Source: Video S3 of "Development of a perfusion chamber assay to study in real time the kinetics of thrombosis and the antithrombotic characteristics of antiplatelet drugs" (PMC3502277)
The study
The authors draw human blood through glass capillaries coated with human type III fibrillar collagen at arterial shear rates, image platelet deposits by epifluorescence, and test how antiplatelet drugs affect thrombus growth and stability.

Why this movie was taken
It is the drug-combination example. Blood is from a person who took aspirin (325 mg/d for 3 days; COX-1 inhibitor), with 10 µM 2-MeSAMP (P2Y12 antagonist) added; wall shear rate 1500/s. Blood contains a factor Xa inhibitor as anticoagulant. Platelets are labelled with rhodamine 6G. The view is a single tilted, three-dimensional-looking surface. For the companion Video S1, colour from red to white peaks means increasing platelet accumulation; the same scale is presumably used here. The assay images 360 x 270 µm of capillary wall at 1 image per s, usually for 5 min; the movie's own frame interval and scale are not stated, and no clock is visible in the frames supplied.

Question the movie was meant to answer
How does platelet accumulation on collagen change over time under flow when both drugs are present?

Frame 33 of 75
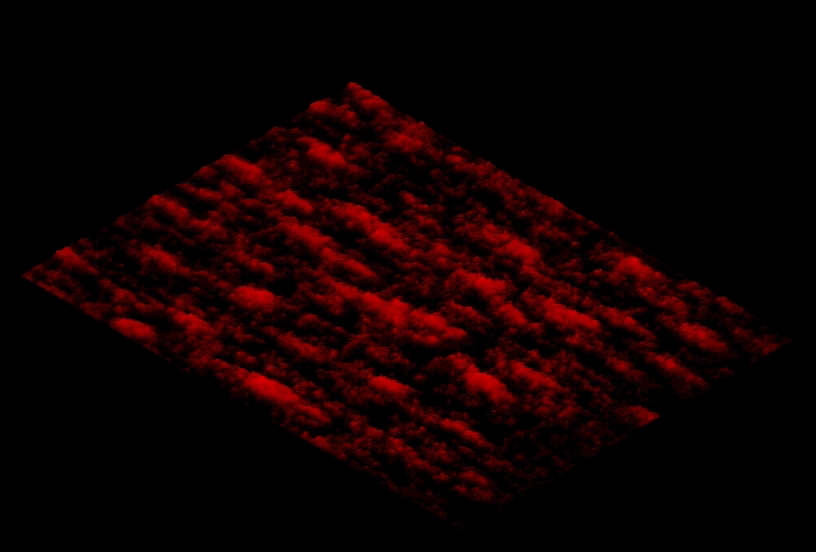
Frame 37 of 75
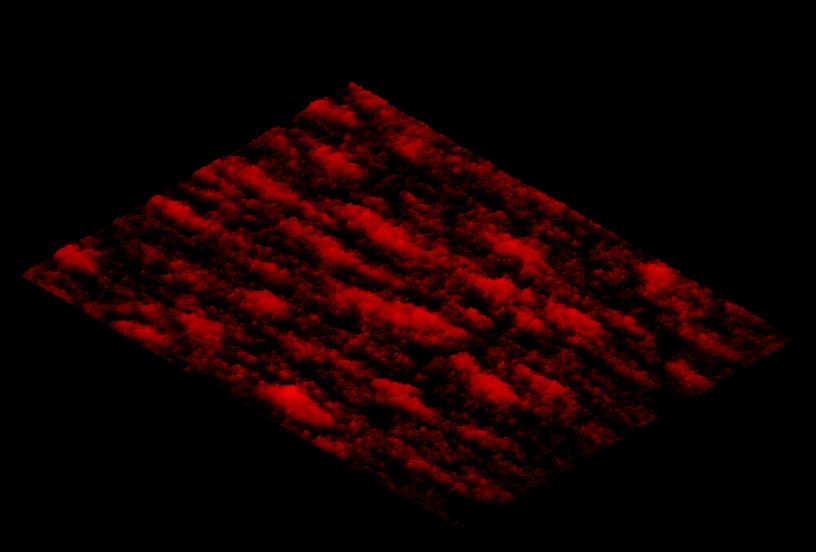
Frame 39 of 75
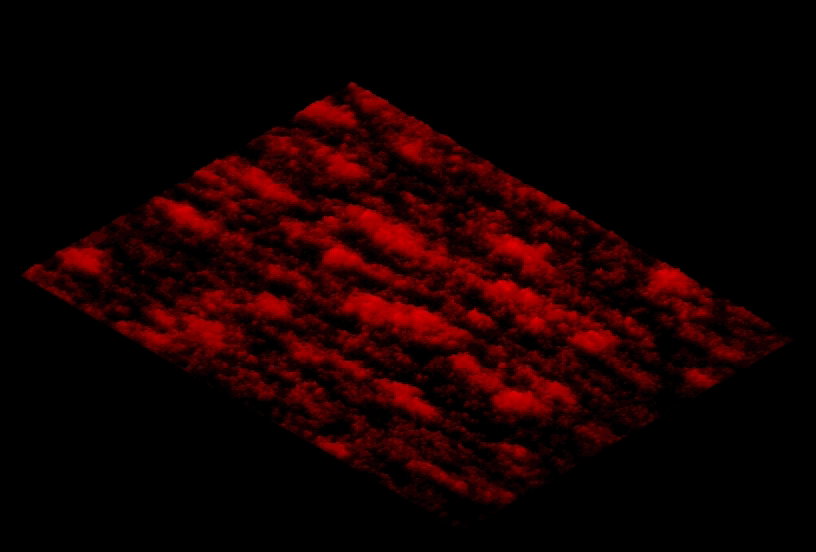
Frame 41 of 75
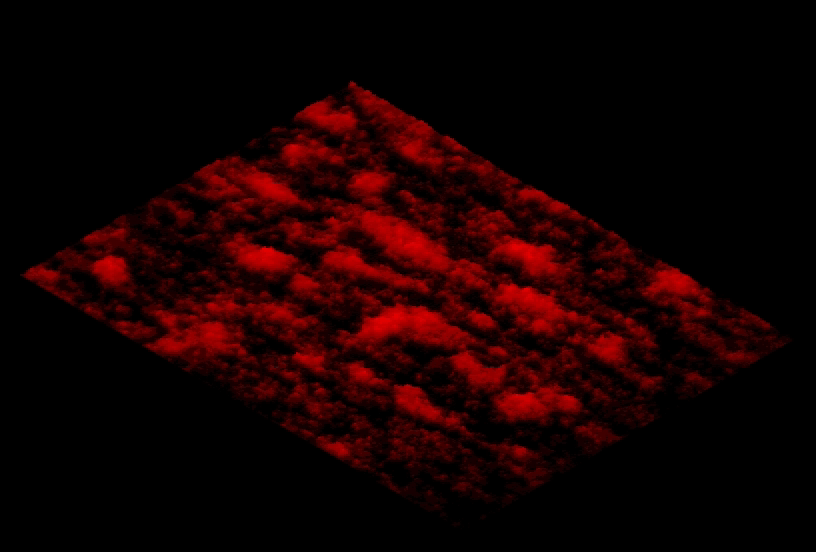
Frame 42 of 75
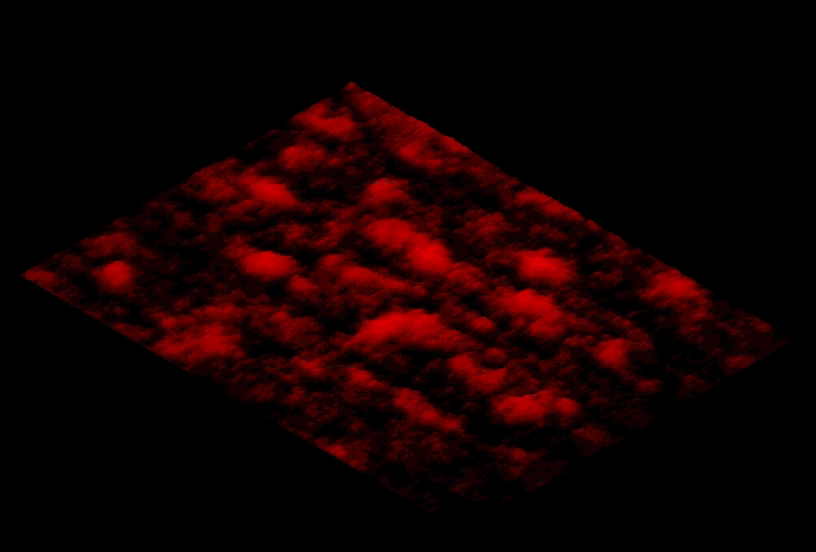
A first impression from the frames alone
Aggregates slide and compact while attached, then fail. Seen: several aggregates travel downstream as units, become shorter and brighter, and then vanish within a frame step, leaving textured low signal on their footprint. The central ridge goes from a long streak (39-41) to two lobes (42), one mound (43) and an empty site (45). Inference: bonds to the platelets beneath break and reform, so the aggregate behaves as a yielding body rather than a brittle one. P2Y12 blockade, which other work links to loss of sustained αIIbβ3 activation, would favour this. Compaction raises height and drag and may reduce the contact area, so it may help cause the break. The sequence is clear; the mechanism is not.

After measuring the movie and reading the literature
Drug-weakened platelet clumps slide before breaking away
In one movie of blood with a P2Y12 blocker plus aspirin, and one with the P2Y12 blocker, many platelet clumps (16-18 of 23-43 and 21-24 of 48-59 tracked) moved bodily downstream by at least 15 micrometres before they were lost, whereas in one untreated movie almost none did (0 or 1 of 34-57).

The reader's main sight is real: in aspirin plus 2-MeSAMP blood, aggregates slide while still held. Two limits come first. There is one movie per condition and no aspirin-alone movie, so the drug cause is untested; and the proposed link from compaction to failure was tested and not supported.

After mapping the tilted surface back to 360 x 270 um, kymographs show continuous oblique tracks. Upstream and downstream edges both advance at least 15 um in 18 of 43, 16 of 32 or 18 of 23 tracks, depending on threshold, and none goes upstream. One aggregate travels from about 190 to 273 um between frames 40 and 50 and is essentially gone at 51. The P2Y12-antagonist movie shows the same (24 of 59, 21 of 48). The untreated movie shows 0 of 34-57 at six thresholds and 1 of 56 at another: its clumps keep their upstream edges and grow downstream. Lateral motion is near zero and a synthetic shift is recovered, so projection and drift do not explain it.

The platelet layer below mostly stays: footprint texture before and after correlates 0.32-0.57, against decoys of at most 0.15, though the lowest value, under the best slider, is below its no-slide baselines. Texture also moves with the clump, but that comparison favours the moving match by selection. The clumps move far slower than the nearby fluid, so they must be bonded. Slip on weak, reversible platelet contacts is the inference; failing alphaIIbbeta3 activation is plausible, not measured.

Compaction with signal kept is clear in 2 of 6 measured aggregates; one shortens by shedding half its signal, and the border ridge keeps its length. Loss is abrupt in 3 of 6. Speed and shortening do not reliably predict loss, and peak brightness falls beforehand on average. Aspirin and 2-MeSAMP are reported to reduce contraction. The streak empties at frame 44. Frame 42 is out of focus, and a flow or mechanical pulse near 41-42 may have hastened the burst, although sliding starts earlier.

The source paper reports embolization and dethrombosis, with Fig 2D showing the rise and fall; in all five figures and the text passages read, no aggregate is tracked. Its Additional file 1 could not be opened. The nearest outside paper, PMC2853564, counts emboli under P2Y12 blockade. What is left as new is the measured sliding before loss, with an untreated comparison. Next: original 1 s images, drugs separately, several donors, tracking rear edges.

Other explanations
1) One clump detaches and another is captured at each step: against, continuous tracks of about 20 frames and texture matching better when co-moving than static (v55, 42->47: 0.55, 0.47, 0.76, 0.58, 0.83 vs 0.23, 0.07, 0.59, 0.03, 0.24). Caution: the co-moving value is the best of many shifts and the static value one shift, so part of the gap is selection. Large jumps at 42-44 remain open. 0.07 for most slides.
2) Downstream growth with upstream loss: fits much of the slow drift before frame 33 and the control's front growth; not fast joint motion of both edges. 0.1 for fast slides.
3) Height projection: would shift rectified u and v equally; mean lateral about -0.1 um. 0.02.
4) Stage drift or focus: whole field registers within 1 um between frames 39 and 56; frame 42 blur (with a transient lateral shift of +2 then -3 um) is real, but sliding precedes it. 0.02 for sliding as such.
5) A flow or mechanical pulse near 41-42: texture correlation falls 0.85 (40->41) to 0.62 (41->42) and several tracks steepen. Could have triggered or hastened the burst; not excluded. 0.25. S2 also slides, but was not checked for a pulse.
6) Size or drag alone: against, untreated clumps grow larger and stay. Donor or coating differences between single movies are not excluded, 0.2.

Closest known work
Nearest: PMC2853564 (opened, passages): P2Y12 blockade or deficiency, whole blood over collagen or plaque, more embolization/disaggregation at shear >500/s. Same outcome and drug target; it counts events, no sliding in the passages read. Source PMC3502277 (opened): same movies, loss reported, motion not. PMC9604507 (opened, passages): review of reversible alphaIIbbeta3 activation, loose shell over packed core; mechanism, not motion. PMC8619398 (opened, passages): selatogrel dissolves the occluding part and leaves mural aggregates, attributed to detachment of single or few platelets; here larger bodies translate. PMC9192180 (opened, passages): aspirin and 2-MeSAMP reduce aggregate contraction after flow stops; speaks against active contraction here. PMC8745592 (opened, passages): Syk and aggregate stability, nothing on sliding returned. Left as new: measured sliding of whole aggregates before loss, with an untreated comparison. Nine searches found no such measurement; open titles and abstracts only.

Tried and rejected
Speed as predictor of loss: not supported, 1 of 4 tests significant and in the opposite direction. Shortening as predictor: 1 of 4 tests. Brightening before loss: contradicted in the main movie on average. Compaction as a general step: 2 of 6 measured. Abrupt loss as the rule: 3 of 6. Empty streak at 45: it is 44. Two lobes at 42: defocused frame. Not adopted as the whole account: drift, projection, front growth, recapture. Red maximum 239 in the main movie, so not clipped, but display intensity is not calibrated height. Not run: texture decoys for co-moving match, flow-pulse check in S2, brightness-matched control windows.

